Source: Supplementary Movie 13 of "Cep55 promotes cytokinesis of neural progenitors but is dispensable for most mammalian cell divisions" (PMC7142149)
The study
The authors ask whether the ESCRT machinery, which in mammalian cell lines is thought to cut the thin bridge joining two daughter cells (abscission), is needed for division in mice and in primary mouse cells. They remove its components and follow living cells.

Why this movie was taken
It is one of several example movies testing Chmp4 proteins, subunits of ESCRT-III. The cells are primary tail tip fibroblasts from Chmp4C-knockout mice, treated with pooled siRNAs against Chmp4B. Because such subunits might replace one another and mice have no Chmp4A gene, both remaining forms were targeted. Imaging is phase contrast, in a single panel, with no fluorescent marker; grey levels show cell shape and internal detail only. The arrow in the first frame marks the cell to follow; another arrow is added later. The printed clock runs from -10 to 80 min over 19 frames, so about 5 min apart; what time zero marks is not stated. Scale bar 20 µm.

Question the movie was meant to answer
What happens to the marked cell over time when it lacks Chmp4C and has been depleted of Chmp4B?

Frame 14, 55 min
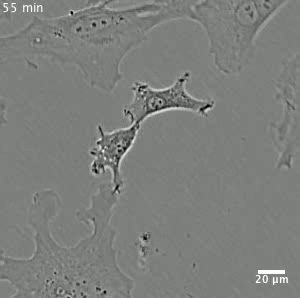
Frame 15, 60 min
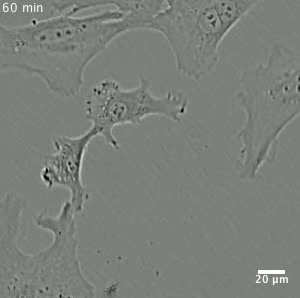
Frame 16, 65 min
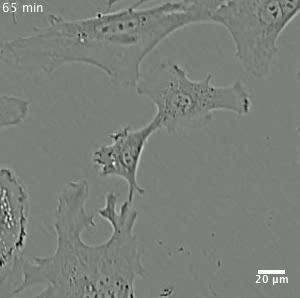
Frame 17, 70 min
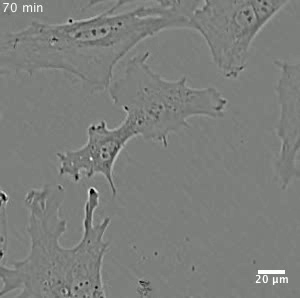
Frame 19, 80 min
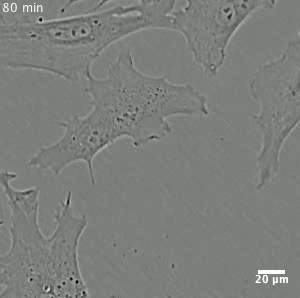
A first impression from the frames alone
The connection was already broad while the nuclei were still moving apart, and reopened fully only later. Seen: the contact is a strand or narrow neck at 50-55 min, but about 5-6 µm wide at 60-65 min, when the nuclei reach their largest spacing (about 57 µm). It then widens to about 11, 22 and 25 µm at 70, 75 and 80 min, mostly after the nuclei reverse. Simple pulling should thin a passive bridge, so the early thickening is unexpected. Inference: reopening may be an active, edge-driven process, in which lamellae spread along the neck flanks or cytoplasm enters an unconstrained bridge, with the cell bodies drawn together afterwards. If so, the failure would be loss of neck constriction during G1-like respreading rather than a delayed final cut. A daughter lamella sliding over an already separate sister remains the main alternative, because phase contrast cannot show membrane continuity.

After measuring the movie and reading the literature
Bridge between daughter cells widened before they rejoined
In one mouse fibroblast that appeared to fail division, the neck between the daughters thickened by two or three pixels while their nuclei were still moving apart, then opened widely as the nuclei came back together; this looks like an ordinary late division failure, which the paper also finds in control cells.

What cannot be tested comes first. This is one failing cell (1 of 1), in phase contrast, at 5 min steps. Cytoplasmic sharing and active force at the neck were not measured and cannot be measured here.

A fibroblast finishing division leaves its daughters joined by a narrow bridge while they spread and crawl apart. Usually it is cut or breaks; sometimes it reopens and the cell ends with two nuclei. The first reader proposed that in this cell the bridge thickened before the daughters drew together, so that reopening is active.

The order is partly confirmed. Nuclear spacing rose from 42 µm at 50 min to 59 µm at 65 min, then fell to 26 µm at 80 min. The neck measured 3.4, 3.3, 4.8, 5.8 and 10.7 µm from 50 to 70 min, then about 22 and 26 µm. The early rise is two or three pixels in a flattening cell with dimming halos. The large opening accompanied nuclear return.

Controls narrow the meaning. In 3 of 3 separating pairs (Movies 5, 11, 12) the narrowest halo width fell. But Movie 5's edge median rose from 2.8 to 4.5 µm, and Movie 11's halo median rose transiently, yet both separated. Early widening is therefore not a specific sign of failure.

The mechanical argument is weak: nuclear spacing is not bridge length, and no long stretched tether forms here. Flattening daughters may simply broaden a short neck that is no longer held.

Continuity is unproven. In Movie 14, 1 of 2 marked pairs came back, looked like one two-nucleus body, and separated again. There a gap and a sharp boundary were visible; here neither is seen. I favour bridge regression, about 80%, over overlap, about 15%.

The paper shows this cell in Fig. 7c as abscission failure, defined as regression after bridge formation, without the 55-70 min frames. The class is no commoner after Chmp4 loss (1.7%) than in wild type (5.9%), and Supplementary Fig. 16 plots only abscission times of cells that succeed. So this cell says nothing specific about ESCRT-III.

The nearest opened paper, PMC4571092, already filmed human fibroblasts on soft gel whose bridges became unstable and regressed until the daughters fused. Septin has been proposed to hold such necks (PMC5823655). Only the exact order in this one cell is left as new. It is a new case of a known kind, of low interest.

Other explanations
1. Overlap of already separate sisters (about 15%). For: Movie 14 (1 of 2 marked pairs) shows phase contrast can mislead: daughters apart at file frames 100-104 look like one two-nucleus body at 116-121 and are apart at 140. Against: there a gap and a sharp dark boundary (frame 112) were visible; here neither is seen from 50 to 80 min. The movie ends at 80 min, so later parting is not excluded.

2. Halo or measurement artefact behind the 60-65 min step only (about 30%; negligible for 70-80 min). For: 2-3 px, dimming halos, compression blocks, rising edge medians in Movie 5 although it separates. Against: two edge definitions agree in this cell, and Movie 12's flattening cells show no rise.

3. Active lamella-driven widening along the flanks (about 25%, compatible with regression). For: fan-like spreading of the upper daughter beside the neck. Against: spreading daughters in Movies 11 and 12 do not reopen their bridges; no actin or membrane marker.

4. Incomplete initial furrowing rather than a mature bridge (about 30%, compatible). For: short granular strand, no visible midbody. Against: controls have similar widths at this stage.

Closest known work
PMC4571092 (opened, passages), nearest: human dermal fibroblasts on soft gel, 5-min time-lapse; daughters form a midbody bridge, it becomes unstable and regresses, and the daughters fuse. Same: fibroblasts, same route, same frame rate. Differs: prolonged bridge, soft substrate, no width-versus-spacing timing in the passages read. What is left as new: only the order of slight neck widening and nuclear return, in one cell.
PMC5823655 (opened, passages): human fibroblasts; septin is proposed to hold the neck and prevent regression; regressed cells move as one unit. Differs: suspension treatment, most cells do not regress.
PMC9730121 (opened, passages), review: respreading daughters pull on the bridge; blebbistatin and profilin-1 loss give late bridge instability or regression. Differs: no width course for this case.
PMC3909275 (opened, passages): anillin/septin control of bridge elongation and diameter in HeLa; defects give binucleation. Differs: narrowing rather than reopening.
PMC7142149 (source, opened): same cell, outcome only.

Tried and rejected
First automatic neck search was caught by internal granules and is discarded for widths (only its nuclear marks are used). The second gave false flanks at 75-80 min (21.5 and 17.6 µm) and was replaced by seeded tracing. Some control traces in a check are partial (14-23 of 25 positions in Movie 11 frames 12 and 18 and Movie 5 frames 7-9), so their medians are rough. Idea that a 5-6 µm connection marks failure: rejected by Movie 5. Idea that any early rise marks failure: weakened by rising edge medians in Movie 5. Idea that a merged look proves a binucleated cell: rejected by Movie 14. Searches found no width-versus-nuclear-spacing study; they cover titles and abstracts only, so absence is weak evidence.

